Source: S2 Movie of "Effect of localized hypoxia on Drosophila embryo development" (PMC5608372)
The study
The authors culture live, dechorionated Drosophila embryos on a microfluidic device that sets up an oxygen gradient through a gas-permeable membrane, and film development at different local oxygen levels.

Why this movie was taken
It belongs to the experiments that use engrailed stripes as markers to follow the germ band shortening stage. Embryos were collected about 5 h after laying and generally placed with their long axis parallel to the gas channels, so that head and tail ends were assumed to be at the same oxygen level. The label gives 13% oxygen. GFP driven by en-GAL4 (grey) marks the engrailed stripes, 14 in the full pattern; the paper names the GFP reporter as mCD8-GFP in the methods but alpha-tubulin-GFP in the results. Widefield fluorescence, 10x objective, single panel. A second striped object is partly in view at the lower edge. The printed clock runs from 0 to 166 min over 84 frames, about 2 min apart. No scale bar; embryo orientation is not stated.

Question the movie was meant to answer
At 13% oxygen, do the engrailed stripes change position over time, and if so, how and how fast?

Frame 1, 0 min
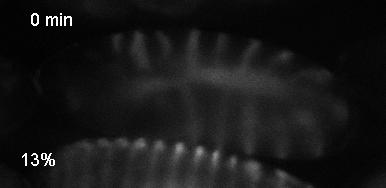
The cells being followed lie in the posterior part of each segment, where en-GAL4 drives GFP, so each stripe works as a landmark on the germ band, the segmented sheet that forms the trunk. In normal embryos the extended germ band folds around the posterior pole onto the dorsal side. It then shortens over roughly two hours at 25 °C, bringing the tail back to the posterior pole as segment cells change shape and the amnioserosa, the thin dorsal epithelium, helps pull. Actomyosin contraction and remodelling of cell contacts need ATP, so the experiment asks whether 13% oxygen, below air's 21%, still supports this movement and at what speed.

Here the germ band still appears folded: GFP stripes line both long sides of the main embryo, and blurred signal curves around one end, probably the posterior. One row reaches much farther toward the opposite, probably head, end; which row is dorsal is not yet certain. Fewer than 14 stripes are clear, likely because some are out of focus or weakly expressing. The diffuse central band is probably yolk or out-of-focus tissue. The neighbouring embryo's brighter, regular stripes suggest a different age or orientation. A single frame cannot show whether shortening has begun.

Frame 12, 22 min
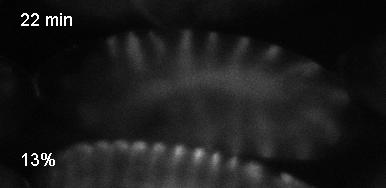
The germ band is shortening at 13% oxygen. Its two limbs slide in opposite directions: stripes on the row that reaches farther headward move toward the presumed head, while those on the shorter row move toward the posterior pole, and signal at that pole shifts round toward the longer row. This settles the earlier uncertainty: the shorter row is probably the dorsal, folded limb and the longer row the ventral one.

Dorsal stripes travel roughly 5% of embryo length in 22 min, fairly steadily after a slow first few minutes. Ventral stripes move less, from about 1% near the head to 4% near the tail. That gradient means the segments are drawing closer together, not merely being carried along. The neighbour's stripes and the main embryo's outline barely move, arguing against drift or whole-embryo rotation.

Germ-band cells are probably shortening along the head–tail axis while the amnioserosa pulls, as in normal embryos, but neither is resolved here.

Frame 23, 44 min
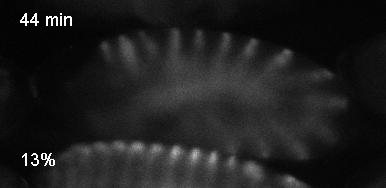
Germ-band shortening continues at 13% oxygen and is probably faster than before. The clearest dorsal stripe travels about 12% of embryo length toward the posterior pole in 22 min, against roughly 5% earlier, fairly steadily with perhaps a slight late rise.

The band moves as one continuous sheet around the pole: one stripe rounds the tip from the dorsal side, while the one ahead passes onto the ventral limb. Ventral stripes shift headward by about 2% near the head, rising to 7–8% near the tail. The first eight are now packed into roughly 8% less length, so the segments themselves are still compacting. The neighbour's stripes shift less than 1%, too little to explain this.

Sustained motion suggests oxygen still supports the energy-dependent cell shape changes, probably aided by amnioserosa tension, though neither is visible. Stripes sharpen near the pole, probably as they rotate into focus. Several remain dorsal, so shortening is incomplete.

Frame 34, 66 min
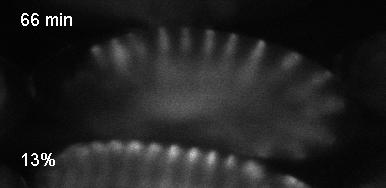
Germ-band shortening continues at 13% oxygen at a roughly steady pace, without stalling. Stripes near the pole travel about 10–12% of embryo length along the curved surface in 22 min, similar to the previous interval. The posterior trunk has advanced by about one segment: one stripe leaves the pole for the ventral limb, the next takes its place, and the one behind it rounds the tip from the dorsal side.

Along the ventral limb, headward shift rises from about 3% at the front stripe to 8% at the eighth, and these eight stripes now occupy about 9% less length. Compaction therefore continues even in segments that never folded dorsally. The neighbour's stripes shift only about 1%, so drift contributes little.

The diffuse central signal also shifts headward, probably because yolk or deep tissue is displaced as the tail retracts. Faint stripes remain on the dorsal side near the pole, so retraction is unfinished. Oxygen is evidently sufficient for sustained movement; whether the pace is normal needs a 21% control.

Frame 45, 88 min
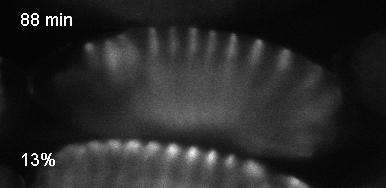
Germ-band shortening reaches its fastest pace at 13% oxygen, then begins to ease by the end of this interval. The ventral and posterior trunk stripes average almost 0.5% of embryo length per minute at 72–78 min, against about 0.35% before, and fall back to about 0.3% after 84 min. Headward shift rises from about 2% of embryo length at the front stripe to 9% at the eighth. The ninth and tenth travel about 12% and 14%, and the first eight stripes now occupy roughly 12–14% less length, against 9% in the previous interval. This uneven shift is probably segment cells shortening along the head–tail axis; passive carriage alone would move all the stripes equally. The neighbour's stripes move about 1%.

The trunk has advanced by more than one segment: the stripe leaving the pole now sits fully on the ventral limb, and the next follows behind it. The tail is not yet back: a dim, blurred dorsal limb still reaches roughly a third of embryo length headward of the pole, while the dorsal stripes on it move toward the pole.

Near the head, the second and third stripes have blurred into one patch, perhaps because the gnathal (mouthpart) segments are crowding together, although defocus could also merge them.

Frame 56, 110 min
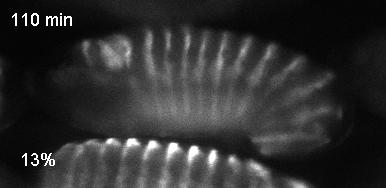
The germ band is still shortening at 13% oxygen, but its ventral limb has slowed sharply while the tail keeps moving. The trunk stripes fall from almost 0.4% of embryo length per minute just before this interval to about 0.1% at 90–96 min, then recover only to 0.15–0.2%. Over the interval the headward shift is about 1% at the front stripe, 3% at the eighth and 5% at the tenth, against 9–14% for the eighth to tenth in the previous interval, and the first eight stripes compact by only 2–3%. The stripes behind the tenth still travel about 6–9%. The trunk therefore slows before the tail does, which fits segments nearing their final length better than a general stall, although an oxygen effect cannot be excluded without a control.

An abrupt focus change between 94 and 96 min sharpens both embryos, so the longer stripes are not new expression; the slowing began before it. The sharper view reveals roughly 14 engrailed stripes across the flank, fanning around the pole. The last stripe lies dorsally, nearly along the long axis, so the tail is still folded. Its inner end, probably the germ-band margin facing the unlabelled amnioserosa, retreats about 4% after 96 min, while its outer end advances about 6% round the pole. The gnathal patch resolves into two adjacent bands, so defocus explains much of their merging.

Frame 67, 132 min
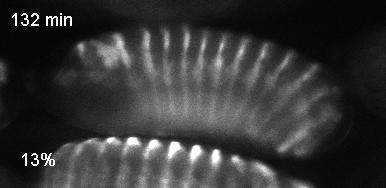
Germ-band retraction at 13% oxygen is now nearing completion, and its remaining movement is concentrated in the posterior abdomen. The last stripe's inner, dorsal end retreats about 9% of embryo length toward the posterior pole while its outer end travels a similar distance round that pole, so the stripe swings from nearly along the long axis to about 40° oblique. The notch between the folded tail and the flank smooths out as the tail unfolds. This movement roughly halves in speed after the first 8–10 min, as expected if little of the fold remains.

The fifth to eighth stripes shift less than 1%, so the middle trunk has essentially stopped compacting, while the eleventh and twelfth still move about 3–5%. That the tail moves briskly while the trunk is already still argues against a general oxygen-imposed arrest.

The gnathal stripes shift headward by about 1–2%, and the first trunk stripe follows by just under 1%, both against a small tailward drift of the neighbour. This could be an early rearrangement before head involution, although focus or slight rotation might contribute.

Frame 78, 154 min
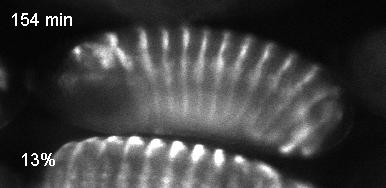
Germ-band retraction at 13% oxygen has essentially finished. The last stripe's dorsal end shifts only about 1% of embryo length toward the posterior pole, against 9% in the previous interval. The middle and rear trunk stripes move less than 1%, also tailward, and the neighbour's stripes drift similarly. The segments are therefore no longer compacting measurably, and the tail appears to rest at the posterior end. The last stripe brightens at its dorsal end, from reporter accumulation or better focus. Retraction was visible from about the start to 135–140 min, so hypoxia did not block it, but only a 21% control can show whether it was slowed.

Slow movement persists at the front. The outer, ventral end of the rear gnathal stripe moves about 2% headward while its inner end stays nearly fixed, tilting it. The first trunk stripe keeps following headward at about 1%, opposite to the drift. This is probably local head remodelling before involution, although slight rolling could contribute; involution itself is not visible.

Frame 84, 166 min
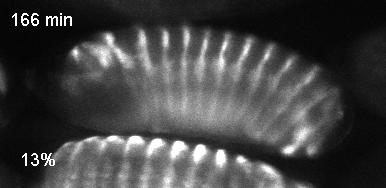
Germ-band retraction stays finished at 13% oxygen: the middle and rear trunk stripes shift less than 1% of embryo length, about as much as the neighbour's stripes drift, and do not draw closer together. The segments therefore hold their shortened arrangement, with no rebound or second phase of compaction.

Small local changes continue at both ends. The last stripe's dorsal end and the adjacent spot nearer the pole move about 1% tailward, at most 1% beyond drift, as that stripe becomes slightly steeper and more compact. The tail is probably still settling, though slight rolling could contribute. The rear gnathal stripe keeps tilting as its ventral end moves about 1% headward, consistent with slow head remodelling. Neither dorsal closure nor head involution is visible.

Overall, the stripes accelerated, the trunk moved fastest around 72–84 min and slowed sharply by 96 min, and the tail finished unfolding near 135–140 min. Oxygen at 13% thus supported complete retraction in this embryo, but slowing cannot be judged without a 21% control at the same temperature.

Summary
The germ band is the segmented trunk sheet, and en-GAL4-driven GFP marks the posterior part of each segment. At 0 min the sheet is still folded around the posterior pole, with stripes on both long sides. By 22 min its two limbs slide in opposite directions: dorsal stripes toward the pole, ventral stripes headward. Movement speeds up by 44 min, and segments round the pole as one continuous sheet. Rear trunk stripes move fastest at about 72–84 min, and front ones least, so segments draw together as well as being carried along. The ventral trunk slows sharply between about 84 and 96 min. The tail keeps unfolding until about 135–140 min, then the trunk holds its shortened pattern to 166 min. Slow rearrangement continues in the head. GFP in the flank roughly triples over the movie, so the reporter keeps accumulating.

In normal embryos, segment-cell shape change helps drive retraction, and the amnioserosa is required and pulls [PMC9574642]. Both probably act here, but neither is resolved. Oxygen at 13% evidently supported this energy-dependent movement to completion in this embryo; in other work, embryos in low oxygen often halt at this stage [PMC4670008].

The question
Yes, clearly, for this embryo: the stripes change position. Comparing 0, 44, 88 and 132 min, the front ventral stripe shifts headward by roughly 10–13% of embryo length and the eighth by about 30%. The first eight stripes end up in about two-thirds of their starting length. Dorsal stripes first move about 0.2–0.3% of embryo length per minute, then 0.4–0.5%. The tenth averages about 0.6% at 66–88 min, peaking near 0.7%. Between 132 and 166 min the trunk is nearly still. The embryo's own outline drifts about 2% headward in the first 95 min, too little to explain this.

Speed is answered only partly: there is no scale bar, focus changes at 94–96 min, and the onset may precede recording. In the paper's 17% movie, dorsal stripes reach about 1% of embryo length per minute at their fastest, against 0.5–0.7% for the rear stripes here. That would fit slowing, and hypoxia slows development in other work [PMC4670008], but it is one embryo each, differently oriented, so slowing is not established without 21% controls.

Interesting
1. Middle trunk segments stop compacting by about 110–132 min, while the last stripe's dorsal end still retreats about 9% of embryo length. Segment shortening and tail unfolding may be partly separable. I am moderately confident, because defocus hid the tail earlier. Membrane imaging in segments and amnioserosa, with laser cuts to the amnioserosa, would test this.

2. Ventral segments that never folded dorsally still compact, and headward shift grows toward the tail. This fits cell shortening within each segment. I am confident of the gradient but not of its cause, since curvature and pushing from the tail could contribute. Segmented cell outlines would separate shape change, rearrangement and passive compression.

3. After the trunk stops, the rear gnathal stripe keeps tilting as its ventral end moves headward. This may be early head remodelling before involution. My confidence is low to moderate, as rolling could mimic it. Longer three-dimensional imaging at 13% and 21% oxygen would show whether head timing shifts relative to retraction.

